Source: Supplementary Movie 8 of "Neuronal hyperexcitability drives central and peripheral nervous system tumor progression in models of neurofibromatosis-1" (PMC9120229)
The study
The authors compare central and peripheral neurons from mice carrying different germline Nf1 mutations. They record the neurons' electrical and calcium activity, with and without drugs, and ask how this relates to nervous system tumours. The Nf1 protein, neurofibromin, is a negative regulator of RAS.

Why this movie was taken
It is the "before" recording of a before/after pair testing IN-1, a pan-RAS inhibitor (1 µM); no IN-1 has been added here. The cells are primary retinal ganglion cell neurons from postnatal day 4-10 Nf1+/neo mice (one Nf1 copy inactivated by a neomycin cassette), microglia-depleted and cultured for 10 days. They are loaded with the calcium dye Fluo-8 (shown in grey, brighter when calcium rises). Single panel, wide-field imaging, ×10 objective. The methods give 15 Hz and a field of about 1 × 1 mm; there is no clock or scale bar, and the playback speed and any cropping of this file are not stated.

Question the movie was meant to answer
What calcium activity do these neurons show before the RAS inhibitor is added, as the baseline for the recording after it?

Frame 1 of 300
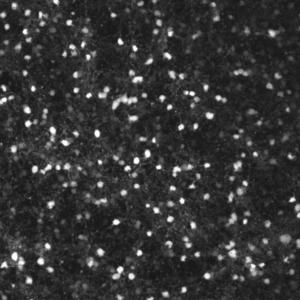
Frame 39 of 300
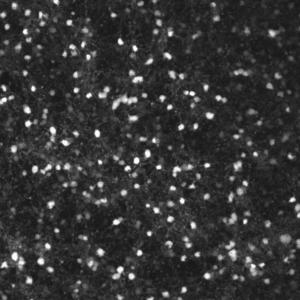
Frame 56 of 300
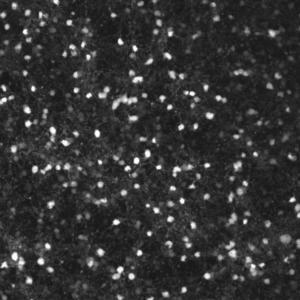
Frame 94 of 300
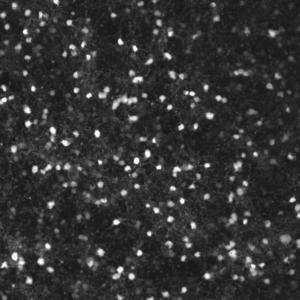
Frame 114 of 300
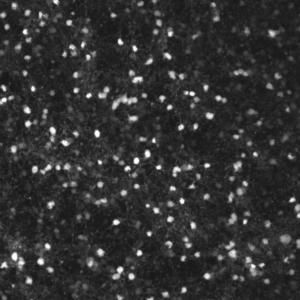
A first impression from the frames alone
A counter-phase set of neurons is active mainly while the bursting ensemble is quiet. Seen, from the frame-by-frame notes: these cells start raised and fade as the first burst begins. They rise near frames 104-110, 211-214 and 254-257, each time as the core clears. They drop fastest as the fourth and sixth bursts develop and start to fall at the seventh. Their gain is 30-50 per cent, and the raised state lasts tens of frames, unlike the core's brief transients. They stay quiet after the first, second and fourth bursts, so the alternation is conditional. The background predicts nothing like this in a ganglion cell culture. Inference: leftover amacrine cells or a tonically firing ganglion cell type may be silenced by burst-driven inhibition and released afterwards. A separate slow rhythm that sometimes aligns with the core is also possible, given only a handful of coincidences. Haze subtraction around dim somata could fake a drop when neighbours brighten, but not the sustained rises after bursts.

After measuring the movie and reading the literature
A second neuron group fires between main bursts
In one recording of cultured retinal neurons, a second group of ten cells lights up together only while the main bursting group is quiet; why it does so was not tested, though one group inhibiting the other is the likeliest reason.

Whether inhibition causes this cannot be tested here: no movie opened has a receptor blocker or a marker for these cells. One timing test also went against a simple version, in which each core burst shuts off the second group: the second group's endings fall near core onsets in 3 of 4 cases, no better than chance (p = 0.11).

What is seen is an alternation. A core of 23 neurons bursts seven times. Clustering unaware of the claim also returned ten other neurons that act together. They start raised, fade as the first burst begins, and rise near frames 103, 211 and 252 as the core clears. All ten are opposed to the core (r -0.31 to -0.50), though as synchronous cells they count as one group. The group's anticorrelation is the strongest of all 300 circular shifts and sits at zero lag. Joint activity occupies 2 frames where 26.7 are expected, and phase-randomised traces give p = 0.0023. It is present in raw traces and confined to somata. Rises follow core endings in 3 of 4 cases (p = 0.013).

The alternation is conditional. The group rose after three of six completed bursts, dipped once without a burst, and was already fading before two. Independent rhythms keep about 30%, mutual influence 20%, inhibition by the core 45%.

Inhibition is favoured because some steadily bright cells lose signal during bursts while their surroundings do not. Opposed cells exceed the shift null in three other untreated Nf1+/neo fields, modestly in two. But dip cells chosen in movie 8 mostly failed in movie 9 (4 of 15 held), and movie 9's own count did not exceed its null. The synchronous opposed group was found in this field only. In the after-IN-1 recording nine of ten of its cells are nearly silent while the core continues; one pair cannot assign that to the drug.

The culture was depleted of microglia, with no ganglion-cell selection described, so amacrine cells are possible but unshown. The paper plots event rates, single example traces and electrode rasters, and nothing about opposed groups.

The nearest known result opened is ON/OFF alternation during waves in intact retina, caused by amacrine inhibition. What is left as new is alternation in a dissociated retinal culture, in one field. Longer recordings with GABA-A and glycine blockers, then RBPMS and amacrine staining, would decide the cause.

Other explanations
1. Two independent slow rhythms that interleave, about 30%. For: few cycles, skipped gaps, ending test p 0.11, B spontaneously dips at 275. Against: exact shift-0 minimum, phase-randomised p 0.0023, interval p 0.00025.
2. Mutual inhibition, or B's ending permitting A, about 20%. For: B declines before A bursts 4 and 6. Against: A bursts 72, 93 and 188 start with B long silent.
3. Shared ionic, metabolic or other non-synaptic coupling, about 3%: could make small dips, poorly explains abrupt synchronous 40% rises. Not tested.
4. Haze subtraction, bleed-through, drift, focus, bleaching or repeated frames, about 2%: raw traces show it, change confined to somata, surrounds flat.

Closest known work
Nearest opened: PMC4861735, review of glutamatergic retinal waves. Intact developing retina: ON and OFF ganglion cells fire adjacent non-overlapping bursts, through GABA/glycine amacrine inhibition. Same: two retinal groups alternating. Differs: layered tissue, fixed 0.8-1 s order in each wave, mechanism shown.
PMC12530179 (opened): anti-phase ON/OFF alpha ganglion cells at about 8-9 Hz in Trpm1 KO retina, via the AII amacrine pathway. Intact retina, fast.
PMC4637421 (opened): two independent oscillatory networks in degenerating retina; supports rival 1.
PMC11015011 (abstract only): cortical "offsembles" inactivated during stimuli. PMC13333928 (abstract only): ensembles alternating with burst and suppression in cortex under isoflurane.
Left as new: the alternation in a dissociated, unlayered postnatal retinal culture, conditional rather than at every burst, seen as an ensemble in one field. Ten open-access searches found no such report.

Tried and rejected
Against the reading: B endings locked to A onsets, 3 of 4, p 0.11. Held-out dip test in movie 9: of 15 cells, 4 at rank below 0.05 (536, 121, 241 with A; 275 with A2), several others positive. B cells in movie 9 against A and A2 pooled: 534 rank 0.013 and 294 rank 0.040; 530, 533 and 540 ranks 0.06-0.34. Movie 9's own count of opposed cells, 8 vs null mean 3.2, 95th percentile 8: not beyond it. A2 vs B r -0.36, rank 0.047, weaker than A.
Not usable: movie 5 (TTX), 15 vs null mean 27.6, but its "core" was one cell. IN-1 effect: one pair, brightness differs (58.5 vs 50.6 mean), so B's silence there is not attributed to the drug; A cells still burst in movie 9 (22 of 23 at gain 0.32-0.87, one at 0.18).
Rejected: background-subtraction artefact, drift and repeats, bleed-through. Times in seconds not given; playback rate unstated.

